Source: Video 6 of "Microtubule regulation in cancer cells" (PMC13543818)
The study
The author uses live imaging and automated tracking to measure microtubule dynamics in cancer and epithelial cells. This part compares human hTERT-immortalised retinal pigment epithelial (RPE) cells with very low MYC with RPE cells engineered to overexpress MYC constitutively.

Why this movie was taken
It belongs to the measurements of dividing (metaphase) RPE cells. It is probably a MYC-overexpressing cell, but no label confirms this. The grey signal is fluorescent EB1, which transiently binds growing microtubule plus ends and appears as moving comets; the exact construct is not stated for these cells. The green marks are not explained; they are most likely the software's comet detections in each frame. Single panel, 120 frames, no printed clock or scale bar. The frame interval is not stated for this movie (organoids in the same paper were filmed every 0.5 s for 1 min).

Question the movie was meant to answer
In a dividing RPE cell, how many growing microtubule ends are there, where are they and how do they move, and what are the size and shape of the spindle?

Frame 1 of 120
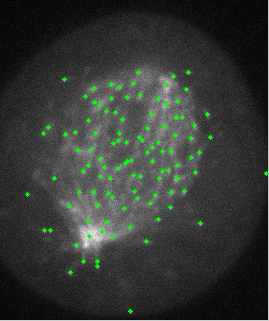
This cell has rounded up for division and put most of its growing microtubules into a spindle, the machine that holds and then separates the chromosomes. Microtubules nucleate at the centrosomes, near chromatin and, through augmin and γ-tubulin, along existing microtubules. Their plus ends grow, pause and collapse, which lets them capture kinetochores, overlap with fibres from the other pole, or reach the cortex as asters. EB1 recognises the GTP-like cap of a growing end, so it reports growth and leaves shrinking ends and stable lattice largely dark. The experiment asks how many ends grow, where and how fast, probably here with MYC overexpressed; in other cells high MYC goes with more of the spindle protein TPX2 and shorter spindles (PMC11040394).

At this moment EB1 is concentrated at one compact pole, where many new ends probably emerge together, and fans out from it into a broad spindle. The opposite end is weaker and more diffuse, with a small bright focus to one side, so the second pole may lie out of focus. About a hundred marks, probably comet detections, lie mostly within the spindle. Few fall in the surrounding cytoplasm, yet short, faint EB1 rays, some of them unmarked, already fan out behind the compact pole, so detection misses part of the aster as well as ends in the crowded pole. Chromosomes are unlabelled, so metaphase rests on the background, and a single frame gives no direction of growth.

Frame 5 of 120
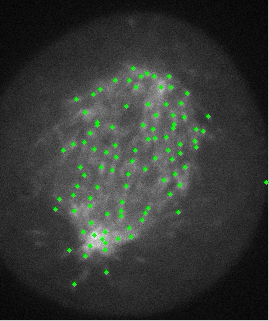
The spindle is holding its form while its microtubule ends turn over in two opposed streams. In the half nearest the compact pole, about four in five of the detections that can be followed move away from it; in the other half, a similar share move toward it. Both streams cover a little under one per cent of the spindle's length per frame. Plus ends growing from two poles would do this, so the far end very probably holds a second pole, although its EB1 is diffuse apart from the small focus, which persists.

The asters show direction too: behind the compact pole, a few detections step outward from frame to frame, and another moves away along its flank before it is lost. This fits plus ends growing from the centrosome toward the cortex, where, in other cells, dynein pulls on astral microtubules to position the spindle. EB1 travels with the growing end by exchanging on and off its cap, and a comet vanishes at catastrophe or when it leaves focus.

A bright patch on one flank barely travels, so it is probably several ends clustered along a bundle. The spindle does not clearly elongate, so nothing here suggests anaphase, and slightly fewer detections do not establish less growth.

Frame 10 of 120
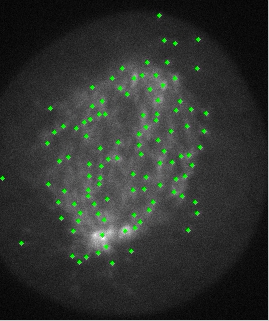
The spindle is keeping its overall form while both ends send growing microtubules outward. Beyond the far end, where earlier frames had few detections, several ends now lie in the cytoplasm, and one steps steadily toward the cortex over three frames. That is how an aster should grow, so it adds to the case for a second pole made by the opposed streams in the spindle, although a small focus shift could also have brought these ends into view. A loose arc of detections has likewise formed just behind the compact pole.

Beside the compact pole, a second EB1 focus has become distinct over about four frames and steps away along the spindle edge, at least as fast as other growing ends. A tip, or a few tips growing together on one bundle, would travel like this; an extra centrosome would not be expected to. It is bright for a single end, so a group is more likely.

Far fewer marks fall on this pole although EB1 there remains bright, which supports undercounting rather than lost growth.

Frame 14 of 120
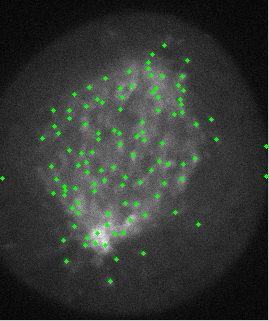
The spindle is extending microtubules from the compact pole into its body, and a few ends can be followed there. Two bright EB1 comets in the central spindle step away from that pole through most of these frames, as expected of plus ends growing toward the chromosome region. Patches nearer the far end mostly drift the opposite way, at a slower and less regular pace, so the second stream continues.

The second EB1 focus stretches and keeps moving along the spindle edge, away from the compact pole, by more than one per cent of the spindle's length per frame. Its lengthening fits ends growing together along a bundle and starting to spread apart.

Asters keep growing too. Two ends on one flank of the compact pole move outward throughout, while several beyond the far end creep outward until their marks drop out one after another. Faint EB1 streaks remain in that cytoplasm in the last frame, so these are mostly lost detections rather than a shared catastrophe. The spindle does not clearly elongate.

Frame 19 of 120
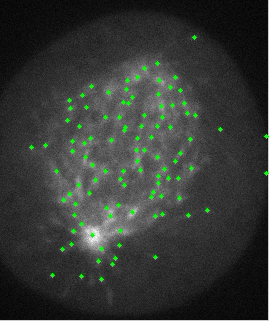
The compact pole keeps sending an aster toward the cortex. Behind it, detections roughly double, and at least three step outward over the last three frames, but EB1 in that aster stays level, so easier detection explains most of the rise. A farther end grows outward throughout and ends as an unmarked streak near the cell edge, so losing a detection need not mean catastrophe. The pole's EB1 also gathers into one rounder focus. Dynein and NuMA draw minus ends together in other spindles, but the centrosome entering the focal plane could do the same.

The far end grows asters too: one end leaves its flank, advances in regular steps for about three frames, then vanishes. This strengthens the case for a second pole, although EB1 there now forms a broad dome without one compact focus.

Beside the compact pole, two bright foci creep into the spindle at about half the pace of that far-end comet, favouring grouped ends or sliding bundles over single tips. Spindle length shows no clear increase.

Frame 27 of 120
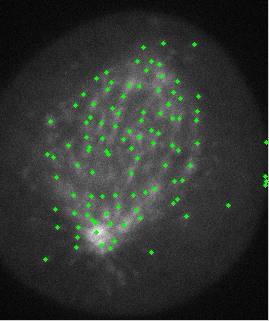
The spindle is feeding growing ends along its outer fibres, and two can now be followed away from the compact pole. On one edge, a bright EB1 focus beside the pole barely moves at first, then advances in nearly even steps toward the midzone. That corrects my last note: its regular travel suits a growing tip, or a few growing together, better than slow bundle sliding. On the opposite edge, an elongated streak moves the same way at roughly half that pace, so fibres may differ in growth or tilt through focus.

The far end gathers EB1 into a short arc pointing inward, consistent with a second set of fibres, though its drift is too small to prove direction.

Behind the compact pole, most aster detections disappear, yet a faint unmarked streak remains, so growth there has not stopped. The pole's rounder focus has also broadened again, suggesting fluctuation or focus change rather than lasting pole focusing. The spindle still does not clearly elongate.

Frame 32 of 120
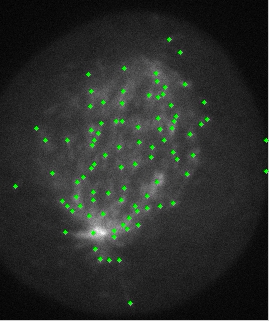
The compact pole is reshaping its EB1 and sending ends outward along several routes. The streak I described behind it is marked again and advances steadily toward the cortex, the fastest of these ends, so the lost detection was not catastrophe. Closer in, another end separates from the pole and creeps outward. On the flank, two ends step away until their marks vanish, and a third then follows.

Toward that flank, the pole's round EB1 focus draws out over about four frames into a narrow lateral spike. New astral microtubules growing together would produce this, though a centrosome tilting or shifting in focus could too.

On the spindle edge, a broad EB1 cluster moves toward the midzone at roughly half the aster end's pace and lengthens. This weakens my single-tip reading for the foci there; probably several ends grow along one fibre, perhaps tilted. Spindle length holds, and fewer detections overall do not prove reduced growth.

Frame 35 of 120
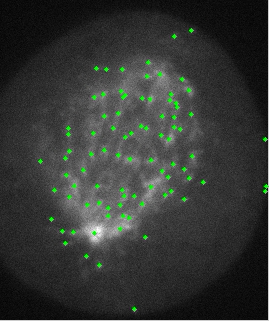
The far end keeps feeding growing ends into the spindle, and single groups there can now be followed. In the outer half of the spindle, an EB1 patch first lengthens, then advances toward the compact pole and gathers into a compact spot. Nearby, a brighter comet follows the far flank in small steps toward the midzone, as ends from an opposing pole should. The stream from that side has run since the start; here it is simply clearer.

On the compact-pole side, the broad edge cluster stops advancing. Its front dims while EB1 persists behind it, so leading ends probably paused or lost their caps as others grew up the same fibre. A fresh EB1 band extends from the pole along that edge, consistent with another cohort.

The pole's lateral spike shrinks back into a round focus, which favours a brief burst of growth or a focus change over lasting reorganisation. Behind it, the fast aster end slows step by step near the cell edge, as though reaching the cortex, though its signal is faint. Spindle length holds.

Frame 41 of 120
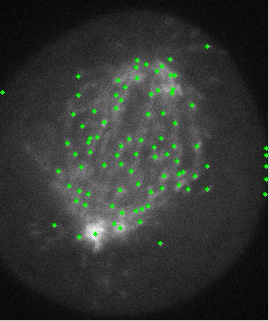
The far end gathers EB1 and sends ends both into the spindle and toward the cortex. Over about four frames, EB1 there brightens by roughly a fifth into a compact focus that creeps inward, then spreads into an arch with two arms by the end. A centrosome need not drift and break up like this, so a cohort of ends leaving the second pole is the better reading, though a focus shift could contribute. Beyond this end, at least three astral ends step steadily toward the cortex, faster than most ends inside the spindle, which is direct evidence of an aster at the far pole.

Long fibres now run inward from the arch with darker lanes between them. On one, a bright EB1 spot barely moves, perhaps ends held at a kinetochore, but chromosomes are unlabelled.

The edge cluster I described as stopped resumes a slow advance toward the midzone and breaks into smaller foci, so it had paused rather than ended growth. The inward-moving spot from the far half stalls and fades.

Behind the compact pole, a short EB1 spur appears and persists, probably new astral growth. Spindle length holds.

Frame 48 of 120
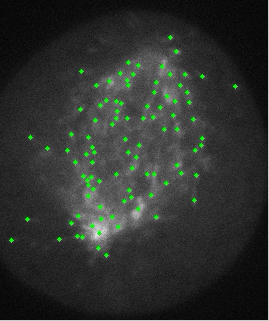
The far pole is building its fullest aster while the compact pole releases another cohort into the spindle. Beyond the far end, detections rise from about two to nine and then settle near four, and at least four ends on different sides of that pole step outward toward the cortex at regular speed. EB1 in this region climbs to its highest level so far, partly from a few bright spots that hardly move. A radial spread of growing ends is what a centrosome produces, so the second pole is now well supported. The far tip also reaches out by about 5% of the spindle's length, without anaphase.

Beside the compact pole, a bright EB1 focus creeps at first, moves quickly toward the midzone for about two frames, then slows and stretches along the fibre axis. Several ends probably start together on one bundle and spread out as they grow at different rates. The pole's own EB1 broadens by the end.

At the far end, the arch opens into two arms and EB1 between them fades, as cohorts on diverging fibres would. The spot I linked to a kinetochore is lost, so that reading is weaker. From the compact pole's flank, two astral ends also step outward, while those behind it mostly creep.

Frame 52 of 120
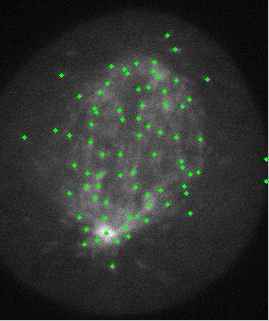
The spindle is beginning to swing inside a cell that stays still. Within four frames the compact pole moves sideways by about 5% of the spindle's length and regains a round, bright EB1 focus, while the spindle's long axis rotates by a few degrees. The far tip draws back, so the spindle looks several per cent shorter. Unequal pulling on the asters, by cortical dynein as in other human cells (PMC6037482), could turn it like this; a spindle tilting out of the plane would also look shorter. The movie cannot separate these.

Along the edge, the cluster released earlier moves mostly with the shifting pole, gaining little distance from it, and it dims. A band extends from the pole behind it, probably a new cohort on the same fibre.

At the far end, both EB1 foci on one side of the arch move toward the midzone, while the patch on the opposite side follows its flank and spreads, so growth from the second pole continues.

Behind the compact pole one astral end advances steadily toward the cortex. Two ends beyond the far pole barely move, perhaps growing slowly or tilted through focus. Fewer marks, some at the image border, make the count unreliable.

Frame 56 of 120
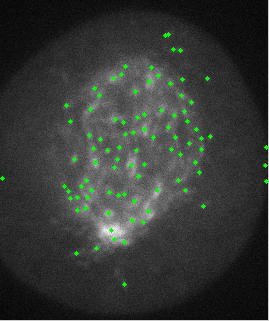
The spindle keeps swinging and foreshortening while growth along its fibres continues. The compact pole shifts farther to the same side, the long axis turns by another few degrees, and the spindle shortens by about 3% more, yet the cell edge does not move. Pulling on asters or a tilt through the focal plane could do this.

On the edge, the leading EB1 cluster I had described as dimming sharpens and now advances away from the pole in fairly even steps, so it had not simply lost synchrony. A second focus follows it from the pole, supporting repeated growth along one bundle.

Deeper in the spindle, an EB1 spot brightens, creeps forward and stretches along the spindle axis, probably as several ends grow together on one fibre. Another nearer the far half brightens but hardly moves; ends at a kinetochore could do this, as could fibres tilted through focus.

At the far end, EB1 foci keep moving inward along both flanks, while the patch ahead of one stalls and dims.

Behind the compact pole, two astral ends step outward, one slowing. Beyond the far pole, a few bright EB1 spots stay nearly still, some now marked twice; the EB1 is real, but it gives no sign of growth in this plane.

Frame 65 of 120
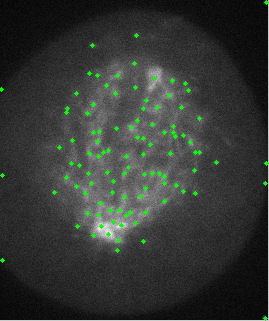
The spindle reaches the end of its swing, and the aster behind the compact pole all but disappears. The long axis has turned by about ten degrees since the swing began, the spindle is at its shortest, about an eighth below its longest, and by the end it starts to turn back. Over the same frames detections behind the compact pole fall to none and EB1 rays there become the faintest of the movie so far. An aster tilted out of focus would fit all of this; fewer astral ends on that side would also fit, and could change the balance of pulling forces.

Over the last three or four frames, EB1 at the far end gathers from diffuse signal into a focus about as bright as its earlier one, with a tail pointing inward. Ends starting together along fibres from the second pole would look like this, though a focus shift could sharpen it.

On the compact-pole edge, the two groups I described as successive merge into one long streak that barely advances, then fades. Their ends probably lose synchrony, pause or undergo catastrophe. The deeper cohort likewise stretches and disperses. A crosswise EB1 patch in mid-spindle stays put for a few frames, then dims; ends stalling near chromosomes is one guess. The compact pole splits into several peaks, so its extra detections need not mean more growth.

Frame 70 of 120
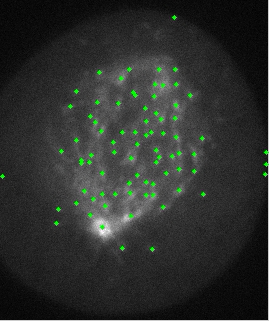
The spindle swings back as its compact pole regathers EB1. The pole returns part of the way toward its former side, the long axis turns back by about five degrees, and the spindle regains about 4% of its length. A rotation that reverses like this suits a spindle rocking within the cell, though a tilt coming back into the plane would look similar. Two thin astral rays fan out behind the pole again.

At the compact pole, several EB1 peaks collapse into one round focus, and a fresh band extends from it along the edge. Farther along that edge, one comet advances toward the midzone, then slows, while a central spot creeps the same way and brightens, probably a cohort sharing a fibre.

The bright far focus loses its tail and moves inward at the pace of a growing end, dimming as it goes. It therefore behaves as a cohort leaving the second pole rather than as the pole itself. Two foci on its flank move toward the midzone too; the outer one stretches along its fibre and slows. Both half-spindles keep growing toward each other throughout.

On the opposite side, one midzone spot brightens without moving. Ends held at a kinetochore could do this, but that is a guess. Fewer marks do not establish less growth, and there is no sign of anaphase.

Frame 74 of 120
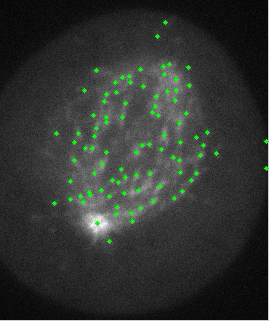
The far half-spindle is sending ends inward while the compact pole's cohorts advance toward them, giving the clearest view yet of growth from two opposed poles. As the far focus spreads, two comets on neighbouring fibres step toward the midzone in every frame; the outer keeps a nearly even pace, while the inner brightens, lengthens and speeds up. Such regular motion suits growing plus ends better than drifting bundles.

From the compact pole, a focus on the opposite flank advances at roughly half the outer comet's pace and stretches, while the central cohort creeps forward, then stalls. The edge band breaks into streaks as its ends probably lose synchrony. The midzone spot I called stationary shifts slightly toward the far end and dims, weakening the kinetochore guess.

The compact pole drifts sideways and broadens. From its flank, one astral end runs steadily toward the cortex and stays visible after losing its mark; dynein there could pull the pole, but that is speculative. Spindle length holds.

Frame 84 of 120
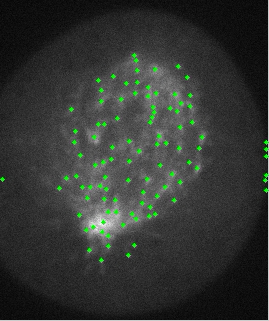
The compact pole is restoring its aster while it keeps feeding the spindle. Behind it, a few short EB1 rays appear and lengthen, detections there rise from none or one to about five, and EB1 in the aster climbs by about half, back to the level of the early frames. Meanwhile the pole splits into two peaks, then spreads into a sideways band. Nucleation around a broadened pole could do this, or a tilting centrosome coming into focus; EB1 cannot separate them. Most ends in the near half of the spindle still move away from this pole, so growth is added toward the cortex rather than switched to it.

Inside the spindle, the inner comet from the far end slows and fades within a few frames, and the central cohort disperses, so neither burst lasts. On the opposite flank, EB1 first stretches along the fibre near midzone, then condenses into a bright patch that hardly moves for the last three or four frames. A travelling tip would not stay put, so ends from the two poles may be stalling in overlap there or held at a kinetochore, which is a guess.

At the far end, EB1 spreads along the flank, then regathers into a small focus. Spindle length shows no clear change.

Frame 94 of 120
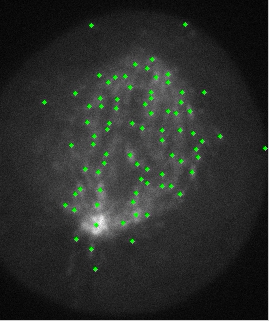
The compact pole is sending a conspicuous cohort into the spindle along two routes at once, on top of its steady stream. Midway through the interval, a narrow EB1 spike rises from the pole along an inner fibre, lengthens toward the midzone and breaks into foci, as a cohort of ends would when it leaves together and spreads out. An EB1 band also extends along the edge again and then becomes patchy. Meanwhile the pole's sideways band condenses into one round focus. Marks behind it fall, but rays remain there with EB1 nearly unchanged, so astral growth continues.

The bright flank patch I linked to stalled overlap or a kinetochore fades within about two frames, so it was short-lived, unless it left focus. A central streak in the far half likewise fades. Later a separate mid-spindle spot moves away from the compact pole, then brightens in place.

The far end regathers EB1, then spreads it into two arms that dim. Of the new marks near the cell edge there, one or two step outward over a few frames and the others scarcely move, so the far aster is only weakly seen here. Spindle length holds.

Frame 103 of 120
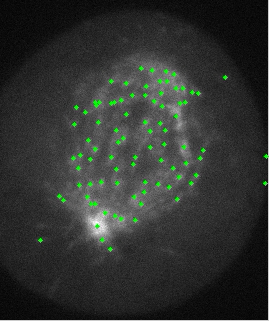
The far end is releasing its most coherent cohort yet into the spindle. One of the two arms I described as dimming rebuilds. Its EB1 gathers near the far tip, lengthens along the flank toward the midzone over about four frames, then brightens and breaks into two foci as its front slows. Because its rear also moves off the far tip, many ends probably started together on one bundle and then lost synchrony; a fibre tilting into focus would brighten too, but would explain this advance less well. On a neighbouring inner fibre, an EB1 patch creeps the same way and then disperses, further supporting a second pole.

The mid-spindle spot from my last note is gone within about three frames. Another appears, barely moves and vanishes, so these are brief growth episodes or focus changes, weak evidence for lasting kinetochore attachment.

The compact pole stays bright while its inner spike disperses. Behind it, several faint astral rays carry few marks, so detections undercount the aster. Spindle length holds.

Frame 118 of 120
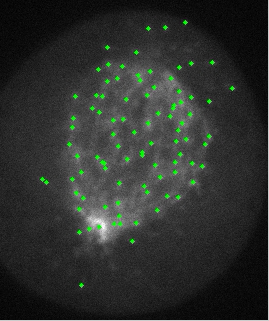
The far end keeps feeding the spindle as its flank cohort breaks up, so growth passes from one fibre to the next. The two foci on that flank join into a longer EB1 streak, then dim as their ends probably lose synchrony. A shorter streak soon brightens on the same line, barely advances and fades, suggesting another group that stalls. On an inner fibre, a patch steps from the far half toward the midzone, then slows into a compact spot, again fitting ends from a second pole.

Beyond the far end, detections rise in the last few frames. One moves steadily outward, but most creep and are faint, so a fuller aster is only probable; a focus shift could also reveal these ends.

The compact pole's round focus opens into a hooked band with an arm pointing outward. Repeated changes of this kind favour fluctuating nucleation or centrosome tilt over lasting pole splitting. Spindle length holds, with no visible anaphase: turnover continues within a steady form.

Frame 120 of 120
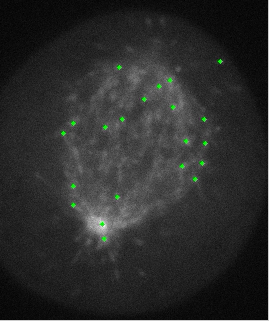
The spindle ends the movie still growing microtubules from both poles without losing its form. Detections collapse from about ninety to about twenty in the last frame, but EB1 persists there as many unmarked comets and streaks, as numerous as before. This is probably an end-of-tracking artefact, because a mass catastrophe should have darkened the spindle.

Beyond the far end, two neighbouring ends step toward the cortex in all three frames, the last time unmarked. This supports the aster I called only probable. Behind the compact pole, short rays and separate comets sit close to where detections lay one frame earlier, so that aster also persists.

The compact pole's outward arm is lost as EB1 gathers into a rounder focus, and a band reaches farther along the spindle edge, probably another cohort. The compact mid-spindle spot disperses, through stalling or defocus.

Overall, ends turn over within a broad, oval spindle that has rocked and changed its apparent length without any net elongation, and with no visible anaphase. The movie alone cannot link this behaviour to MYC.

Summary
The spindle keeps its form by constantly replacing its microtubules: ends start growing near the poles and along existing fibres, carry EB1 while their caps last, then pause, shrink or leave focus. Growth runs in two opposed streams from the first frames to the last. In the half nearest the compact pole most ends move away from it; in the other half most move toward it. So there are two poles, although only one stays compact and EB1-rich while the other shifts between foci, arcs and arms. Bright EB1 clusters travel within these streams from the compact pole (frames 7–27, 41–60, 89–94) and from the far pole (65–74, 98–104), then stretch and fade, probably as ends sharing bundles lose synchrony. Asters grew toward the cortex from both poles, with more behind the compact pole near frames 13–19, 80–94 and at the end, and more beyond the far pole near frames 41–48. Between frames 46 and 74 the spindle swung by about ten degrees and back, looking up to an eighth shorter, while the cell edge stayed still and the compact pole's aster faded and returned. There was no net elongation and no visible anaphase, which fits metaphase, although chromosomes are unlabelled. The last-frame fall in marks is probably a tracking artefact, since EB1 comets persist.

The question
The movie answers partly. About 70–110 ends are marked per frame, averaging about 96 in the first thirty frames and 81 in the last thirty. This is only a rough minimum: crowded poles are undercounted, rays go unmarked, and some marks lie on the image border. About nine in ten marks away from the border lie in or against the spindle. Spindle ends advance by about 1% of the spindle's length per frame and astral ends by about 1.5%; faster astral growth was also found in metaphase pig kidney cells (PMC13322201). The spindle is a broad oval, about 1.4 times longer than wide and about two-thirds of the rounded cell's diameter. Without a scale or frame interval it gives no absolute size or speed. One cell cannot test MYC, though high MYC has been associated with more TPX2 and shorter spindles in other cells (PMC11040394).

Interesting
1. EB1 travels in clusters along the same fibres and then disperses. This could mean bursts of nucleation, perhaps by augmin, which adds microtubules along existing ones (PMC9481612), or guided growth along bundles. Repetition is well supported; the mechanism is not. Faster imaging with single-end resolution, a γ-tubulin label and augmin depletion would test it.

2. The two poles differ: one holds a compact focus, the other rarely does, although both send ends inward and into asters. They might differ in centrosome maturity or nucleation, but spindle tilt is at least as likely. My confidence in a real asymmetry is low. Volumetric imaging with centrin and pericentrin labels would decide, and comparing low-MYC cells would show whether MYC matters.

3. The compact pole swings sideways by almost a tenth of the spindle's length (frames 46–60) and back by frame 74, as the spindle shortens and its aster behind that pole fades. Drift of the whole cell is ruled out, because its edge does not follow. Cortical NuMA and dynein pulling on asters (PMC6037482) could rock it; tilt is the main rival, but would need about thirty degrees to explain all the shortening. I am sure of the swing, unsure of the cause. Tracking both centrosomes in three dimensions, with dynein inhibition or laser cutting of asters, would test it.

